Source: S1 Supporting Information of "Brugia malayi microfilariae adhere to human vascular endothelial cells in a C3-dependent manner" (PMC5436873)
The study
Brugia malayi is a nematode that causes lymphatic filariasis. Its first-stage larvae, the microfilariae, live in the host's blood, and their number in peripheral blood changes with the time of day; for the remaining hours most are held in the lung capillaries. The authors put microfilariae together with cultured human umbilical vein endothelial cells (HUVEC) to study how the worms and the cells interact.

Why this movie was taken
It is part of the basic description of the co-culture in static conditions, without flow. Living B. malayi microfilariae, obtained from infected gerbils, were kept with a HUVEC monolayer in medium with 10% human serum, and examined after 24 hours. Single view, phase contrast, 10x magnification; no fluorescent marker, so colour reports nothing. The dark surround is outside the round field of view. Frame interval, real duration and scale bar are not given; no clock is printed.

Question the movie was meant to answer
How do the microfilariae move and behave in relation to the endothelial cell layer, and do individual worms differ?

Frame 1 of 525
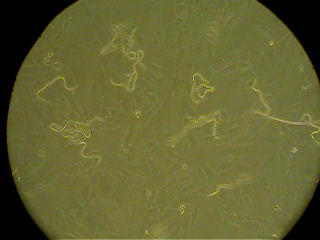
Brugia microfilariae are first-stage larvae, slender worms a few hundred micrometres long and typically enclosed in a loose sheath. They swim and writhe by contracting longitudinal muscles alternately on opposite sides of the body against a pressurised body cavity, sending bends along its length. In the host, blood flow carries them, so remaining in lung capillaries at some hours probably requires them to resist being swept away, perhaps by holding onto the vessel lining. Endothelial cells form that lining, and here a HUVEC monolayer stands in for it, without flow, so any displacement should come mainly from the worms' own effort. The test is whether worms travel freely over the cells or stay anchored while still moving, and whether all do the same.

After 24 hours together, the endothelium still covers the visible floor as faint, elongated, closely packed cells. About ten worms or tangles lie over it, some bent or looped alone, others apparently intertwined. Many bodies have doubled or smeared outlines, which suggests they are alive and bending faster than the camera resolves; the single extended, smooth strand near one edge may be a straight worm or a fibre. Small rounded bodies are probably detached cells or debris. One frame cannot show attachment.

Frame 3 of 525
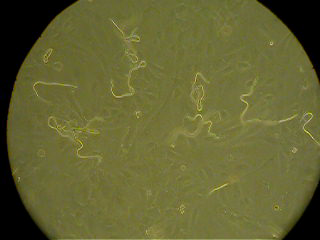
The microfilariae are alive and bending strongly, but most change posture without leaving their places. Alternating contraction of muscles on opposite sides of the body would produce this. The smooth strand I thought might be a fibre is a worm: it has since curved along its length and swung its outer end. A nearby worm goes from a shallow curve to a sharp zigzag, and the isolated worm on the opposite side reshapes its arch into a hook.

Several worms keep one end or stretch nearly fixed while the rest sweeps. In the lowest worm, one tip stays put as the adjoining body straightens and the remainder blurs, through speed or by rising above the focal plane. This fits local anchorage to the endothelium, but in so short an interval thrashing without net progress would look similar. Worms differ: some extend, while others stay looped or tangled. The endothelial layer and small rounded bodies hold still, so neither drift nor flow explains the movement.

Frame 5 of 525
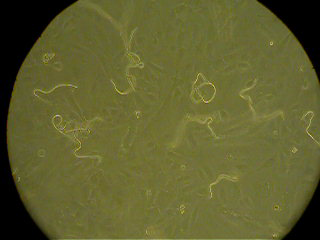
The microfilariae keep driving bends through the body while particular stretches stay in place, so the muscle work is spent on reshaping and sweeping rather than on travel. In the worm near the right side, the upper end and its sharp kink hold position, while the smooth strand at its free end pulls in and curls at its outer tip. Together these are nearly twice as long as a lone worm, so the strand is probably a second worm joined end to end and carried by the first. In the central pair, one tip stays put as the adjoining body straightens, while a second body swings, blurred by speed or by lifting off the focal plane. The worm above them opens a narrow, folded loop into a round one, yet its apex hardly moves.

The same fixed points persisting through large posture changes make local attachment to the endothelium more likely than at the last note, although tangling or snagging could also hold a stretch. Head and tail cannot be told apart here, so which end holds is unknown. Worms differ in vigour: one in the upper cluster throws its free end outward, while the one at the right edge shifts only slightly.

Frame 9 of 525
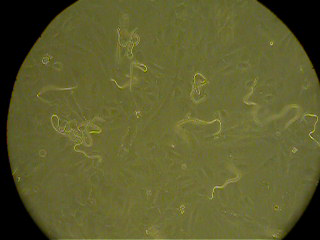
The microfilariae behave like tethered whips: a repeatedly bending free part reaches out and is drawn back while the other end keeps its place. The lowest worm shows this best, as it straightens and then folds into a zigzag around the same tip. Near the right side, the joined second worm stretches as far as the neighbour at the edge, then recoils into an S, while the first worm's upper end stays in place and the two remain linked. Such recovery of the starting point after a full extension favours anchorage over thrashing that happens to go nowhere.

In both cases the held end is sharp and the outer part is broader and fainter, even when its curve is clear. The outer part is therefore probably lifted into the medium above the endothelium, with the held end near the cells.

Worms still differ: the upper one gathers its long arm into tight coils, the looped one collapses its ring beneath a steady apex, and the isolated worm opposite flexes only slightly between two ends that both keep their places. Tangling cannot easily explain the hold in the lone lowest worm, but what grips, sheath or body, is not visible.

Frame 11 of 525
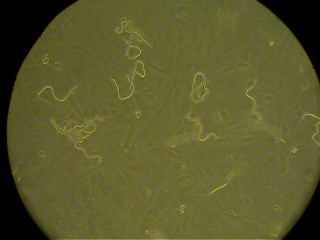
The microfilariae keep recycling the same strokes around held ends, and a worm's bends deepen and relax rather than staying as fixed creases. In the worm near the right side, the upper end stays put while the kink below it deepens into a tight S and then relaxes, as the joined second worm folds down and straightens. The kink I earlier called a held point is therefore a muscular bend; only the end holds. Posture is mostly replaced from one frame to the next, so the direction in which bends travel along the body cannot be read. The second worm's far tip is sharp while its middle is blurred, so blur reflects speed as well as lifting.

The lowest worm pulls its zigzag straight with its tip shifting only slightly, suggesting a hold with some give. The isolated worm opposite, barely flexing before, forms a full S between two ends that both stay where they were, so differences in vigour are partly momentary and a worm can be restrained at both ends. Beneath the left tangle, a trailing stretch stays still while the bodies above it churn, perhaps a held portion or a quieter worm.

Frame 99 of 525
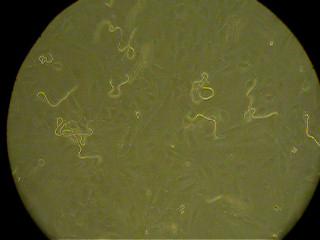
The microfilariae remain in place through many cycles of bending, so their muscle work still yields no net travel and sustained anchorage is the better reading. The worm near the right side swings the second worm on its free end through a wide arc, and the two stay linked, yet its upper end is where it was. The held ends of its edge neighbour and of the zigzag worm beside the looped one also persist; the lowest worm's has shifted slightly. The isolated worm, and the one between the upper and left tangles, refold between two ends that both stay put, so two-point restraint is already common. The stretch trailing from the left tangle keeps its far end, making a held portion likelier. Two small rounded bodies have meanwhile drifted in different directions, probably stirred by the worms, so loose objects can move here.

The looped worm reshapes its upper loop but keeps its lower side in place, so that side, rather than the apex I called steady, is probably held. One small ring opens into a curl and is probably a tightly coiled worm. The upper worms have spread apart, showing that tangling there is partly reversible, and a defocused body now hangs above the monolayer beside them. The endothelium shows no visible disruption.

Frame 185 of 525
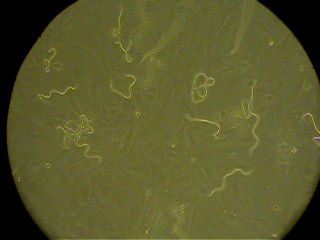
The microfilariae are still holding their stations, so the anchorage lasts while the muscles keep working. The lowest worm sweeps its arm widely and throws it into several bends, yet its held tip has barely moved. The worm beside the looped one keeps its ends in place through repeated refolding, and so does the isolated worm opposite, whose inner end is the steadier and whose outer end wanders only slightly more. Two-point restraint therefore lasts as long as holding by one end does.

Worms differ in reach: the looped worm and the left tangle rearrange within small areas, while others throw out long arms. A long, defocused body now extends above the monolayer from the upper right margin, and may be swimming free or held outside view; others hang between the upper tangle and the looped worm. The worm near the right side folds sharply where the second worm joins its free end, and the two bend separately, which supports two linked bodies rather than one long arm. Two rounded bodies have drifted slightly, but the endothelium looks unchanged.

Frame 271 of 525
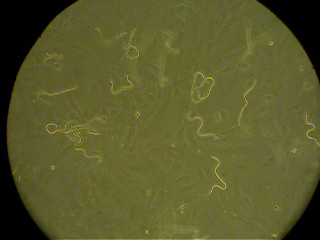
The microfilariae still spend their muscle work on bending in place, so the anchorage has outlasted another long run of strokes. The lowest worm works a wide-reaching arm around a tip that stays near its earlier position, and the worm near the right side still bends from its upper end, while two rounded bodies have shifted slightly in the moving medium.

Restraint at two points now looks like a stable arrangement: the worm beside the looped one, the isolated worm and the one between the upper and left tangles each refold into S-shapes or arcs between two ends that stay nearly put. The looped worm's lower side also keeps its place as its opposite loop flips shape, and the left tangle throws a loop outward without losing its trailing end.

The defocused body near the upper right margin has been joined by another and stays in the same region, so entanglement or a hold is possible, though neither is visible. Near the top centre, another defocused body keeps its lower end steady, although whether that worm has moved there is unclear. The second worm carried by the one near the right side is faint here, probably because it has risen out of focus. The endothelium shows no visible damage.

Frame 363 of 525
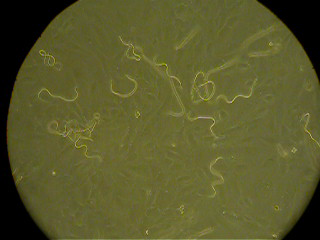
The population now looks mixed: most microfilariae hold their stations while a few move above the monolayer, either carried by others or not visibly held. The second worm joined to the one near the right side has swung across to the looped worm's side, defocused because it is lifted into the medium. Its far end sweeps widely but its near end stays linked to its partner's free end, so it is being carried on a tether rather than swimming away. Beyond it, the two defocused bodies near the upper right margin have shifted somewhat outward, and one briefly overlaps it, giving the look of a single very long worm.

The defocused body near the top centre now has its lower end farther toward the middle of the field, so if it is the same worm, any hold there was temporary; it also meets the upper tangle's free arm and may be entangled with it.

Against this, the worm near the right side still pivots on its upper end, the lowest worm's tip has barely moved, and the worm beside the looped one, the isolated worm and the one below the upper tangle refold between the same two ends. Since all share the same unperfused medium, restraint probably differs between individuals or over time. The endothelium looks unchanged.

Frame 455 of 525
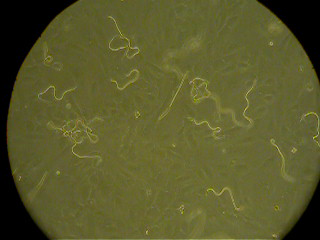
Individual microfilariae now show three behaviours on the same endothelium: lasting anchorage, settling toward the cells, and drifting or being carried in the medium. Both ends of the isolated worm, the upper end of the worm near the right side and the trailing end of the left tangle remain where they were, and the lowest worm's tip stays near its place. The worm beside the looped one again refolds between two steady ends.

Meanwhile a worm has come into focus on the lower right, where only a faint blur lay before. It curls and straightens near the monolayer, but its upper end wanders by several times more than the held ends do, so it has probably settled without yet being firmly anchored. A second worm has settled as a straight, sharp body next to the looped worm. It comes from the hanging group that earlier met the upper tangle's arm, and defocused bodies still join its upper end, while its lower end has kept roughly to one region. The two bodies at the upper right have drifted toward the margin and faded, so they were not firmly held there.

The worm near the right side still carries the second worm, which now reaches toward the looped worm, together about twice a neighbour's length. The endothelium still shows no visible gaps.

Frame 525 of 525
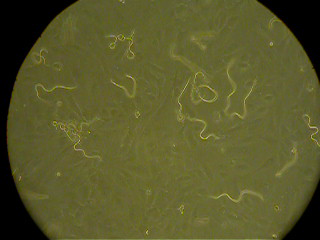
The microfilariae end the movie still dividing into holders and less fixed worms, and holding proves to vary in strength. Both ends of the isolated worm, the left tangle's trailing end and the upper end of the worm near the right side keep their places while the free bodies refold, and the worm beside the looped one still bends between two steady ends. The lowest worm's tip wanders slightly about its place, more than those ends do, so its hold is probably loose or elastic.

The worm on the lower right gives up its earlier upper position. It coils into a small ring, then abruptly straightens and stays extended for a run of frames, with its lower end nearly in place and its upper end beside a rounded body, before bending again. Any hold it has is therefore recent and loose. The sharp worm next to the looped one slides its lower end about half a body length, toward the worm beside the looped one, so settling near the cells does not by itself mean anchorage.

The two bodies near the right side swing together through a V yet stay joined, supporting an entangled pair, one of them carried by its anchored partner. What grips remains unseen. The endothelium shows no visible gaps, so this activity causes no obvious damage.

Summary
Brugia microfilariae bend by contracting longitudinal muscles alternately on opposite sides of the body. Against still medium this should move a free worm, but in most worms here it only reshapes and sweeps the body. By frames 3–11, individuals were already refolding around ends that kept their places. By frame 99 those ends had outlasted many strokes, and the upper end of the worm near the right side, both ends of the isolated worm and the trailing end of the left tangle were still in place at frame 525. The isolated worm's ends stayed within a few hundredths of a body length while its middle swept a wide ellipse. The kymograph, which crosses the looped worm and its neighbour, shows bending throughout, with no lasting pause and mostly within the same two territories. Other worms were less fixed: a defocused group came down from near the upper tangle to lie beside the looped worm (frames 363–525), two bodies at the upper right drifted to the margin, and a lower-right worm settled into focus by 455 without a firm hold. A long second worm that swept above the monolayer around frame 363 was tethered to the free end of the worm near the right side. The endothelium showed no visible gaps. Anchorage therefore probably varies in duration and strength, while muscle activity continues.

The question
The movie answers this partly. Most microfilariae stay over the same patch of endothelium while writhing vigorously, and several pivot on an end, as frames 1, 9, 99, 363 and 525 show. Individuals do differ: some hold by one end, at least three refold between two nearly fixed ends, the lowest worm's tip has some give, some are tangled or linked, and a few drift or settle without a lasting hold. Without flow, a persistent pivot indicates local restraint, probably attachment; binding of these larvae to vascular endothelial cells has been reported by others (PMC3510151). The movie cannot show whether the grip is on cells, matrix or plastic, which end holds, or what molecules act. Serum dependence and cell dependence need comparison cultures.

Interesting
First, faint, nearly motionless strands continue beyond some ends, for example the outer end of the isolated worm in frames 1, 9 and 525. They could be empty sheath stuck to the monolayer, tethering a worm that moves inside it. My confidence is low, since defocused body or a cell edge could look similar. Labelling with wheat germ agglutinin, which has been used to tell sheathed from exsheathed larvae (PMC2577134), and comparing artificially exsheathed larvae, would test this.

Second, the isolated worm, the worm beside the looped one and the worm between the upper and left tangles each keep both ends in place from frame 1 to 525. In frames 240 and 370 the last of these lifts its whole middle out of focus while both tips stay sharp near the cells. Two-point restraint might resist flow better than one. I am confident of the positions, less so of attachment. Head and tail markers with graded shear would test it.

Third, two bodies near the right side are joined end to end from the first frames to the last, together about twice the length of a single worm, so an anchored worm can apparently retain a partner. Confidence is moderate. Differently labelled worms, tracked in three dimensions at several densities, would separate entanglement from overlap.

